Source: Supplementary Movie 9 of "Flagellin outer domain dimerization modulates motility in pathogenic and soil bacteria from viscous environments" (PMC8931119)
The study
The authors solve cryo-EM structures of flagellar filaments from several bacteria, including enterohaemorrhagic E. coli (EHEC) O157:H7, whose flagellin outer domains form a sheath around the filament core. They mutate flagellin residues at a contact between outer domains and test what the sheath does in motility.

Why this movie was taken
It belongs to a comparison of free swimming in E. coli K-12, wild-type EHEC and an EHEC flagellin mutant. This one shows the FF mutant (N319F N323F in the H7 flagellin FliC); in the paper's swimming assays this is EHEC 86-24 lacking its own fliC and carrying the mutant gene on a plasmid. Cells are in motility buffer. Single panel, phase contrast, no fluorescent marker; filaments are not labelled. Recorded at 30 frames per second, 33 ms per frame; 196 frames, so about 6.5 s if none were dropped. No scale bar or clock. The authors added an arrow that moves at various time points but always points at the same bacterium; text beside it names its behaviour, sometimes with a time in seconds.

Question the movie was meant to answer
How do cells with this mutant flagellin swim and tumble, and how long does each behaviour last?

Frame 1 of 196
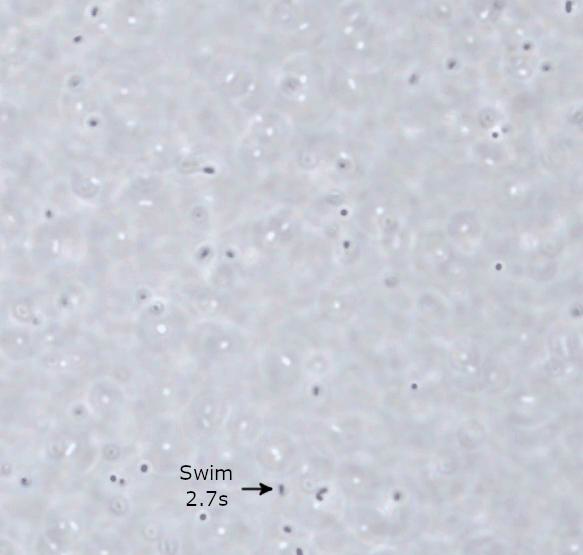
These are EHEC cells suspended in motility buffer, each driven by several helical flagella that rotary motors turn using the ion gradient across the inner membrane. In E. coli generally, counterclockwise rotation gathers the filaments into a bundle that pushes the cell forward. When phosphorylated CheY switches one or more motors to clockwise, filaments leave the bundle and change helical form, and the cell tumbles and reorients. K-12 runs typically last about a second and tumbles a tenth or so.

In H7 filaments, the flagellin outer domains form a sheath around the core. Here N319F and N323F alter a contact between those domains, so the movie asks whether cells can still hold a run and recover from a tumble when that contact is changed. The filaments are unseen, so their state must be inferred from how the bodies move.

The cells lie at many depths, some sharp and dark, others bright or ringed because they are out of focus. Some appear as short rods and others as dots, probably rods seen end-on, as expected of cells free to point in any direction. The authors score the arrowed rod as swimming, with 2.7 s probably the length of that run. One frame cannot show motion, so its bundle is presumably formed, but that remains to be tested.

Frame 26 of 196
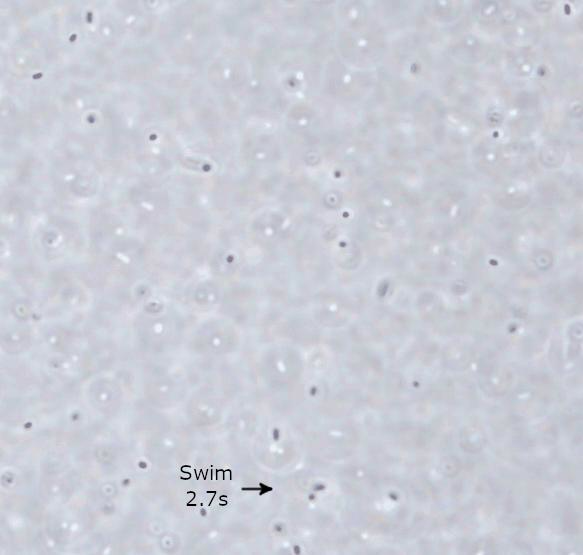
The arrowed cell holds a run with no tumble, so its mutant filaments are probably pushing together as a working bundle. It advances along its long axis at a nearly constant pace, about five body lengths in 0.8 s, which is far too straight and steady for Brownian motion. The rod tilts from side to side by some 15–25° as it goes. That is the wobble expected when the body counter-rotates against an off-axis bundle, and the heading survives it.

Other FF cells also make directed runs. One toward the left edge of the field swims roughly twice as fast, while another nearby is slower than the arrowed cell. Altering the contact therefore does not abolish thrust. Most neighbours stay almost in place, jittering and turning; only about one in seven of the cells that can be followed makes clear headway. The rest may lack working filaments, have stalled motors, be stuck to the glass, or be tumbling for long periods; this interval cannot separate these. The run so far fits the 2.7 s label, which has yet to elapse.

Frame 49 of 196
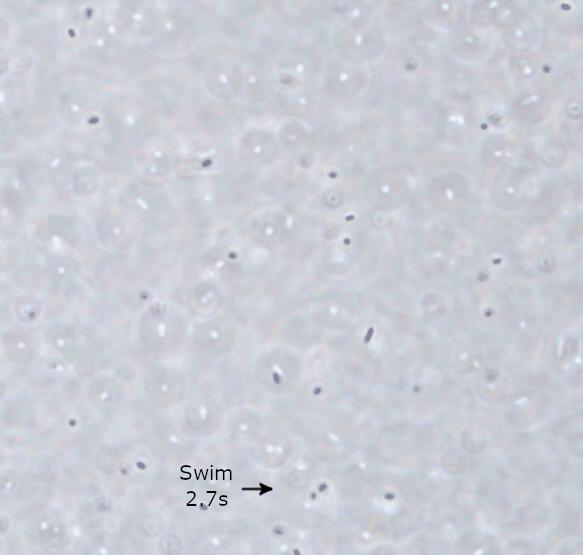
The arrowed cell keeps the same run going, so its bundle has probably stayed intact, with no motor reversal strong enough to break it. It covers another five or so body lengths in about 0.77 s at much the same pace as before, now roughly 1.6 s of uninterrupted swimming. Its body still tilts to alternate sides without turning the path, as expected if it counter-rotates against a slightly off-axis bundle. That is already longer than the typical one-second K-12 run, although run lengths vary widely and one cell cannot show that the mutation changes switching.

A longer rod nearby makes a directed run the opposite way, sharpening as it swims into the focal plane. Its tilt swings more widely, by some 30–50° from one frame to the next, yet its progress stays even, so wobble alone should not be scored as tumbling. Other swimmers blur away as they change depth, so losing sight of one does not mark the end of its run. Many neighbours still turn with little net displacement.

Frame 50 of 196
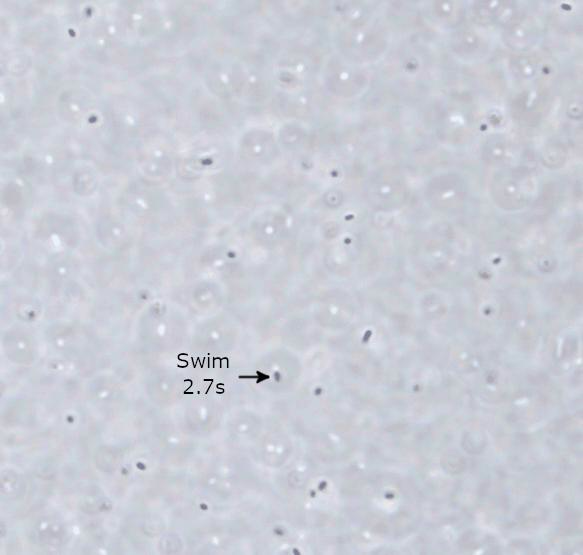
The arrowed cell is still in the same run. Only 33 ms has passed, and it advances roughly a fifth of a body length along its existing heading, in line with its average pace so far. The large jump is the authors' arrow catching up with the swimmer, not a burst of speed. The gap between the arrow's two positions matches the ten or so body lengths the cell has covered in 1.6 s, which supports the earlier estimate, and the "Swim 2.7 s" label is unchanged.

The cell is now crossing the image of a bright, out-of-focus neighbour without deflecting. That neighbour probably lies at another depth, so the two need not be touching. The longer rod heading the opposite way also moves only slightly and keeps its wobble. Nothing here suggests that motor switching has broken either bundle, but one frame interval is too short to rule out a brief reversal.

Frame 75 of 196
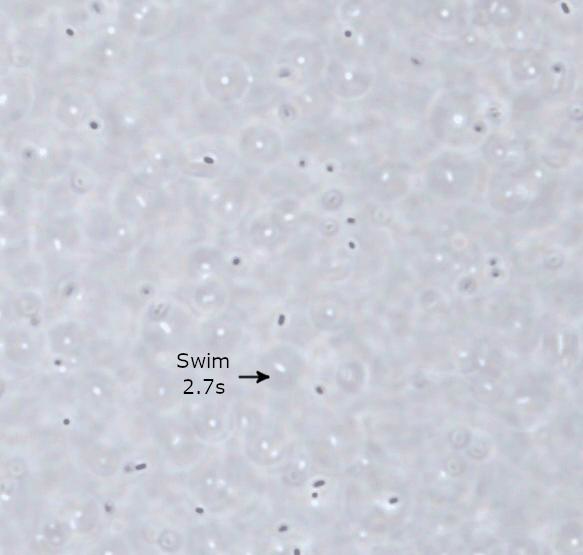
The arrowed cell is still in its first run, now about 2.5 s long, so its mutant filaments have probably kept propelling it as one bundle. In the last 0.83 s it covers another five or so body lengths along almost the same line, at close to its earlier pace and without a stop or sharp turn. It clears the out-of-focus neighbour without deflecting, which supports their lying at different depths. Its body keeps tilting to either side of the path, so the wobble persists without growing into a tumble.

The longer rod heading the opposite way blurs into a ringed image while still advancing. Its progress in the image slows as it blurs, probably because it is angling out of the focal plane, though real slowing is possible.

Two rods farther off cross images and change orientation relative to each other with little net travel. Brownian motion could explain this, so it is not clear evidence of tumbling.

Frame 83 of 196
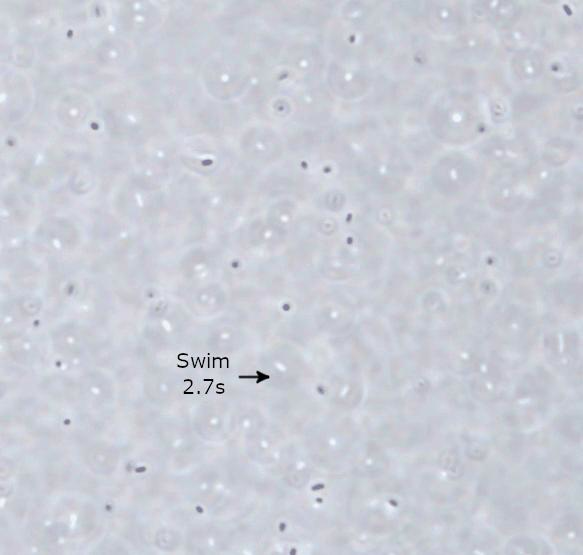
The arrowed cell's run appears to end here, about 2.65 s in, close to the authors' 2.7 s even though their label has not changed yet. At least one motor has probably switched to clockwise and disrupted the bundle, though the filaments are unseen.

For the first 0.1 s the cell swims on at its earlier pace and its body only wobbles. Progress along the path then falls to roughly half. The body swings past its usual tilt until it lies across the old heading, then shortens to a dot, so it is now nearly end-on. Brownian rotation rarely turns a cell this size so far in about 0.1 s, so a tumble is the better reading. Turning into depth could explain part of the lost progress in the image.

Elsewhere, a cell near the left edge keeps swimming faster than the arrowed cell did, so the change is specific to the arrowed cell. Whether its mutant filaments can re-form a bundle is still untested.

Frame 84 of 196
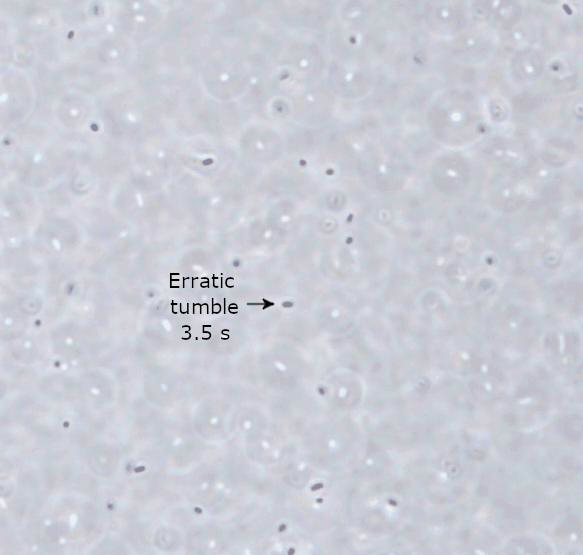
The arrowed cell keeps tumbling, swinging from nearly end-on to a short rod lying across its old heading within 33 ms. Brownian rotation would typically turn a cell this size only several degrees in that time, so torque from its own flagella is the likelier cause. This strengthens the earlier reading that its bundle has been disrupted. Its centre shifts about a quarter of a body length, but a single step from a turning body says little about thrust.

The authors now score an "erratic tumble" of 3.5 s, which would fill nearly all the remaining movie and exceed a typical K-12 tumble some thirtyfold; it still has to be seen. If it holds, mutant filaments with the altered outer-domain contact may be slow to re-form a bundle. Prolonged clockwise rotation of one or more motors could look the same, and filaments are unseen.

The fast cell near the left edge keeps swimming, so FF cells are not all tumbling.

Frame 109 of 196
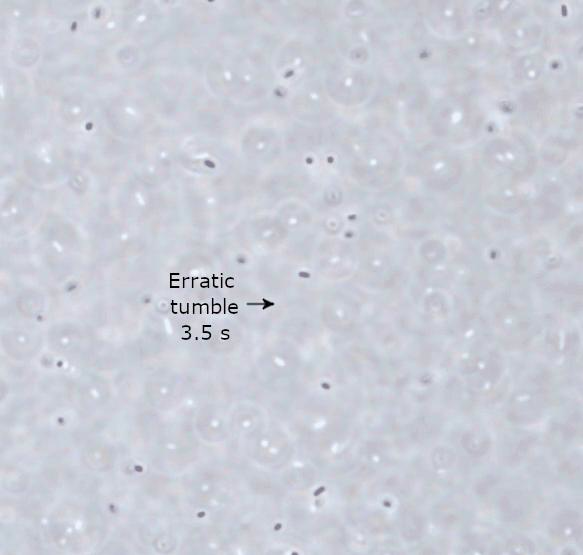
The arrowed cell stays in its tumble for another 0.83 s, already several times a typical K-12 tumble. Its flagella have probably not re-formed a bundle that can hold a heading. The body swings again and again between lying across its old heading and lying nearly along it, with brief end-on moments of no more than about 70 ms. Its axis typically turns by about 35° from one frame to the next, against about 14° for the wobble during the run. Most other sharp FF rods turn by only 3–10° per frame over the same time, so Brownian rotation is not enough and the torque is probably flagellar.

Thrust is not lost. The cell's centre moves about three body lengths, well beyond most neighbours' jitter, but unevenly and at roughly 60% of its running pace. It drifts forward, veers sideways, nearly stops and briefly doubles back before moving on, and it stays sharp, so it is probably not swimming far in depth. Short-lived partial bundles working against loose filaments would explain this stop-start drift, and repeated motor switching could give the same pattern.

Another cell farther off turns by about 22° per frame with little travel, again several times more than its still neighbours, so it is probably tumbling too.

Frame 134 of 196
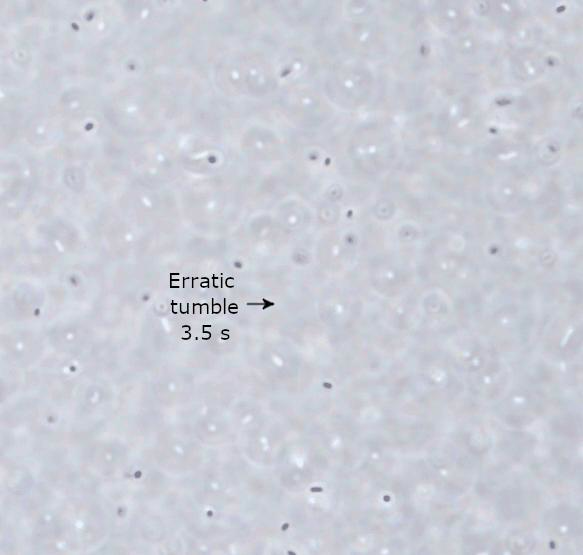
The arrowed cell is still tumbling, about 1.7 s into the authors' 3.5 s, so its flagella have probably not yet formed a bundle that can hold a heading. They still generate thrust. The cell covers nearly one body length in the first 0.13 s, slows, drifts sideways, then turns back over about 0.17 s and slows again. It ends only about one and a half body lengths from its start, after a path roughly twice as long. Most sharp neighbours stay put and rock only slightly, so Brownian motion is an unlikely cause.

While still sharp, for the first 0.37 s or so, the body keeps reorienting: across the old heading, nearly along it, across again, end-on, and once more along it. Its image then blurs over about 0.1 s and becomes ringed, so it is probably also moving out of the focal plane, and its late slowing may be partly travel in depth. Changing partial bundles would fit this stop-start, doubling-back path. Repeated motor switching would too, so the defect cannot yet be assigned to the altered outer-domain contact.

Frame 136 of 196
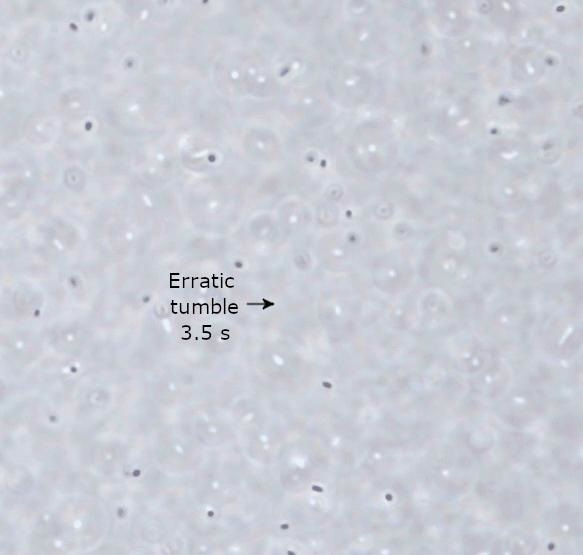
The arrowed cell probably keeps tumbling, now nearly 1.8 s in, with flagella that still turn the body without holding it on a heading. The cell remains ringed and defocused, ahead of the arrow, which has not caught up. Its blurred outline lies roughly across the field, then within the last 33 ms swings to a steeper slant. That is more than Brownian rotation would usually allow in one frame, but defocus makes the angle uncertain, so this supports flagellar torque only modestly.

Its centre shifts by roughly a third of a body length in 67 ms, mostly in the first step. That is close to its earlier running pace, yet too brief, and too blurred, to indicate a re-formed bundle. The nearby sharp rod hardly moves, so drift of the fluid is not carrying the cell. The cell has not come back into focus, so it has probably stayed away from the focal plane; any travel in depth remains unmeasured. Nothing here separates slow bundling from repeated motor switching.

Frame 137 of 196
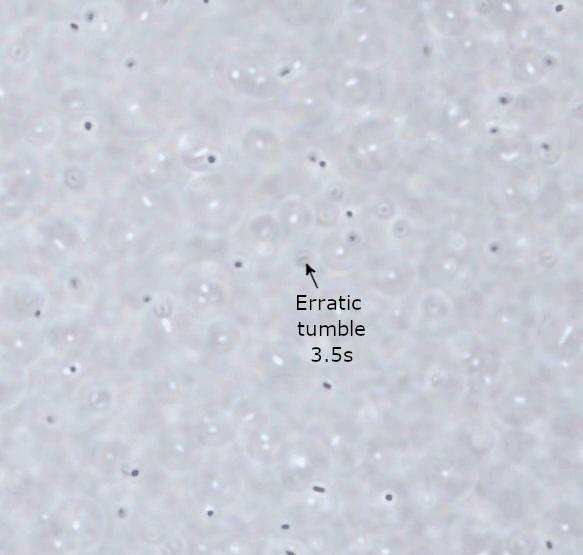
The arrowed cell is still tumbling, about 1.8 s in, and its flagella appear to be turning the body without moving it forward. Within 33 ms its outline swings from a steep slant to lying almost flat across the field, undoing the swing of the step before, while its centre barely moves. Back-and-forth turns this large in consecutive frames are hard to explain by Brownian rotation. They would fit filaments pulling against one another outside a shared bundle, though the faint, defocused image leaves the angle uncertain.

The cell's contrast drops further, so its depth or tilt has probably changed, and some motion along the optical axis may go unseen. The arrow's jump is only the authors catching up, and it confirms that the ringed cell followed earlier is the same one. Their score is unchanged, so they treat this as one continuous tumble. The sharp rod nearby stays in place.

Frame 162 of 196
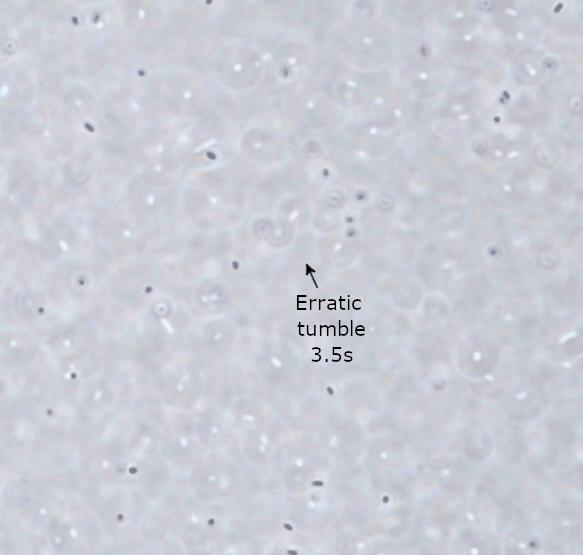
The arrowed cell, now about 2.6 s into its scored tumble, still has flagella that turn the body and generate thrust without holding a steady heading in the image. Over about three body lengths in 0.83 s, roughly 60% of its running pace, its ringed image creeps onward and then bends aside beside another out-of-focus cell. Inside the ring the body's image changes almost every frame for the first 0.3 s, from a bar to a dot and to a bar along another direction. Later it flickers between a compact spot and a smear. Other out-of-focus FF cells keep nearly the same image from frame to frame, and even one that is swimming changes much less, so defocus alone does not explain this and the body is probably still turning over.

The rings widen and their centre goes from dark to bright, as in neighbours far from focus, so the cell is also moving steadily away from the focal plane and some travel is hidden in depth. A wobbling cell swimming nearly along the optical axis could give some of this flicker, so the evidence is weaker than the sharp turns before.

Two other FF cells farther along hold nearly straight runs of about four to six body lengths. One sharpens as it enters focus, and the other blurs while keeping its heading. Mutant filaments can therefore sustain directed swimming, so the long tumble may reflect slow or unreliable rebundling, or prolonged motor switching, rather than lost thrust.

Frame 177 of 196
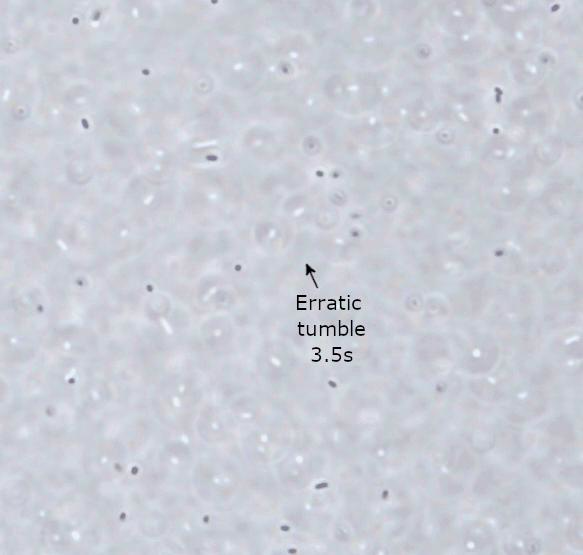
The arrowed cell, now about 3.1 s into its scored tumble, probably still has no bundle that can carry it on a heading across the field. Its likely ringed image, now merging with that of an out-of-focus neighbour, shifts by no more than about one body length in 0.5 s, slower than the creep before. Its centre keeps flickering between a compact bright spot and a smear. That flicker began before the two images overlapped, so changing tilt is the likelier cause, though overlap contributes here and depth may too. The interval supports continued turning only modestly.

Other FF cells keep swimming. One ringed cell holds a nearly straight run of about four body lengths. Another covers roughly three, faster in the second half, and stops short of overlapping a nearby rod. Two touching cells turn and flex with little travel, so contact or Brownian motion could explain their movement. The mutation thus leaves thrust available, while why this tumble lasts so long stays unresolved.

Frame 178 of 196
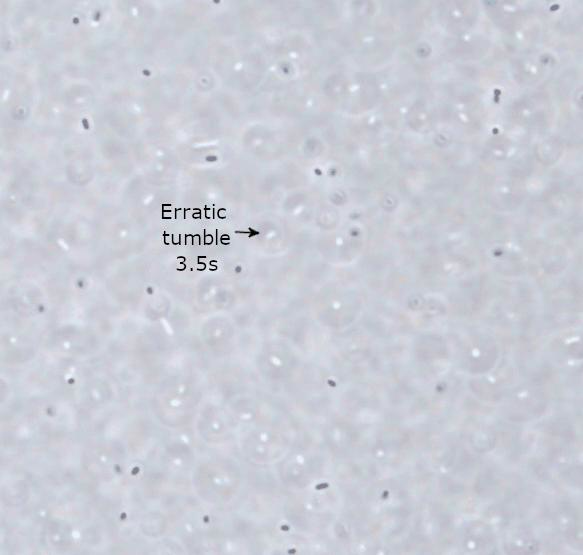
The arrowed cell is still scored as tumbling, now about 3.1 s in, and nothing in this 33 ms step shows its flagella re-forming a bundle that drives a run. The arrow's jump is the authors catching up. It now points to the merged, ringed image followed in the last two notes, which makes the doubt about the cell's identity smaller. The arrow's two positions lie roughly five body lengths apart over about 1.4 s, a little over half the distance its earlier run would have covered. Thrust therefore continues, but it produces less travel across the field, and some movement may be hidden in depth.

The bright centre beside the arrow swings by nearly 40°, from a steep to a shallower slant, while staying almost in place. A bright out-of-focus rod nearby changes its slant by only about 10°, so flagellar torque is probably turning the arrowed cell's body. The image still overlaps an out-of-focus neighbour's, so a single step is modest evidence. Slow rebundling and prolonged motor switching both remain possible.

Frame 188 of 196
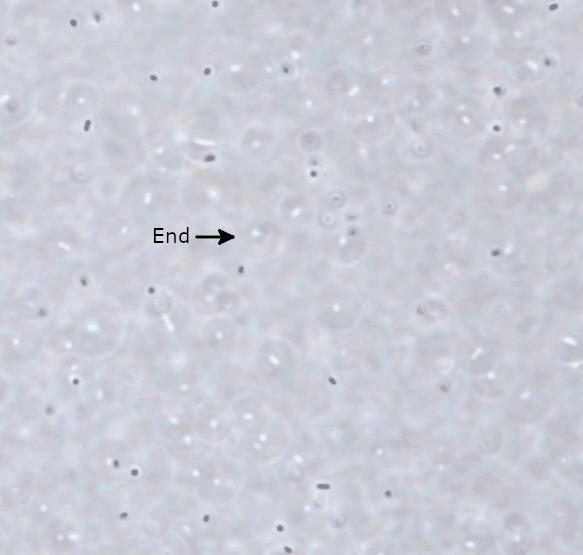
The authors stop scoring the arrowed cell here, about 3.5 s after its run ended, without any clear return to steady swimming. Its flagella have therefore not been shown to re-form a stable bundle, and 3.5 s may be a minimum set by the end of tracking. The bright centre of its image creeps a little over one body length in 0.33 s, pausing on the way, below its running pace, and begins to separate from the neighbour's image.

Where it is clear of the arrow, that centre is often elongated, and its axis swings by tens of degrees between consecutive frames. A bright rod just beyond it keeps its slant nearly unchanged at similar defocus, so the arrowed cell's body is probably still turning over. Some of the swing could come from a cell rolling while it points close to the optical axis.

Travel in depth is a real concern: a ringed cell farther off sharpens into a dark dot in about 0.25 s while shifting no more than about a body length across the field. It probably swam nearly along the optical axis.

The earlier sharp, in-focus turns remain the best evidence that this FF cell tumbles unusually long. Slow rebundling and prolonged motor switching both remain possible.

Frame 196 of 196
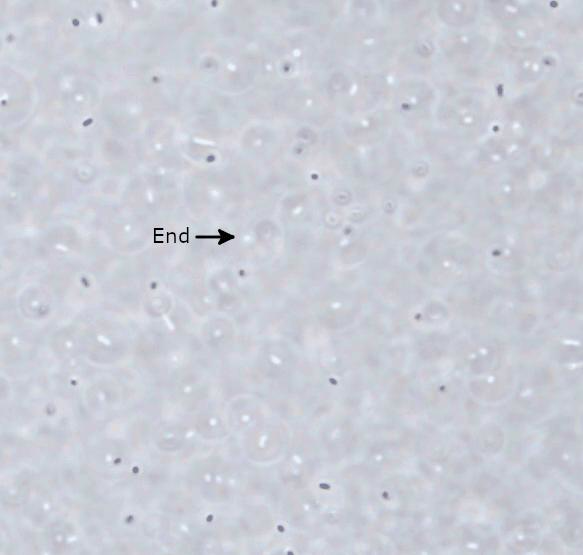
The movie ends without clear evidence that the arrowed cell has re-formed a stable bundle, although its flagella may now be pushing more consistently. The bright centre belonging to it creeps about one body length in 0.27 s, fairly steadily and at a little over half its running pace, while the ringed image beside it stays put. Their separation shows two cells whose images had overlapped. As it moves, the centre keeps changing from a dot to a short rod lying in one direction and then another, often by more than 40° in a frame, whereas most nearby out-of-focus rods hold their slant. Its body is therefore probably still turning, as in a continued tumble or a partial bundle that cannot align it. A run angled steeply in depth with a wide wobble is less likely but not excluded.

Other FF cells keep swimming. One comes into focus while covering about two body lengths. A bright out-of-focus rod advances steadily even as its tilt swings back and forth, again wobble without loss of heading.

The arrowed cell therefore showed a 2.7 s run, then an erratic tumble of at least 3.5 s by the authors' score. Mutant filaments can propel cells, and slow rebundling remains plausible, but prolonged motor switching is not excluded, and one cell cannot give typical durations.

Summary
EHEC cells swim by turning several helical filaments with rotary motors. In E. coli generally, counterclockwise rotation bundles the filaments for a run, and clockwise switching of even one motor can break the bundle and cause a tumble [PMC3917375]. The FF mutation alters a contact between the outer domains that sheathe each filament.

The arrowed cell ran nearly straight and at a nearly constant pace of about six body lengths per second from 0 to about 2.65 s, with a wobble of some 15–25°, so its mutant filaments probably worked as one bundle. It then stopped advancing, swung across its heading and turned end-on within about 0.1 s. Until about 4.0 s, while sharp, it turned repeatedly, and until about 4.4 s it drifted in a stop-start, doubling-back path, so its flagella still generated force but held no heading. It then moved steadily out of the focal plane. Its blurred image kept changing between bar and dot far more than its neighbours' images did, so it probably went on turning over. The authors end the tumble at about 6.2 s; no clear run follows by 6.5 s. Other FF cells kept making directed runs throughout.

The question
The movie answers for one cell. It swims straight for about 2.6–2.7 s (frames 1–79), and its body turns from frame 80 show the run ending. The authors score the next 3.5 s as an erratic tumble (frames 84–187). Turning without a held heading is directly seen in focus to about frame 120, already over 1.2 s. Rapid changes of the defocused image support it to the end, more weakly, because a wobbling cell swimming in depth could mimic part of them. The duration may be a minimum, since recovery is not shown.

The companion movies give a comparison. The authors score a 0.2 s tumble for a K-12 cell, and 0.2 s and 0.6 s tumbles for a wild-type EHEC cell, and both cells visibly run again afterwards. The FF tumble is thus about six to seventeen times longer, which fits a defect in recovering from tumbles. One chosen cell per strain gives no typical durations and cannot by itself assign the difference to the mutation.

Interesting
The tumbling FF cell still travelled, at roughly 60% of its running pace in frames 84–109, whereas the wild-type EHEC cell stayed almost in place during its 0.6 s tumble. Partial bundles may form and fail, or motors may switch repeatedly. The paper's labelled-filament movies lean toward the first: wild-type EHEC filaments splay in a tumble and gather again within about 0.6 s, while two filament strands on one FF cell stay apart for about 5 s. That FF cell hardly travels and may be stuck, and the frames are too slow to show motor direction. Faster imaging of labelled filaments on free-swimming cells, with tethered-cell measurements of motor switching, could separate these.

Several swimmers wobbled without losing heading, one widely. The K-12 cell also wobbles during its run, so wobble alone does not mark the mutant. Three-dimensional tracking of FF and wild-type cells, with filament counts, would show whether its size differs.

FF cells differed greatly: one swam about twice as fast as the arrowed cell, while most stayed almost in place. Plasmid-borne flagellin could vary between cells. In other flagellin-knockout E. coli, weak plasmid expression restored only about half of motility [PMC7758877]. Sticking to glass or shearing could also explain it. I am confident of the variation only. Measuring speed and filament number in the same cells, and repeating with a chromosomal mutant, would help.

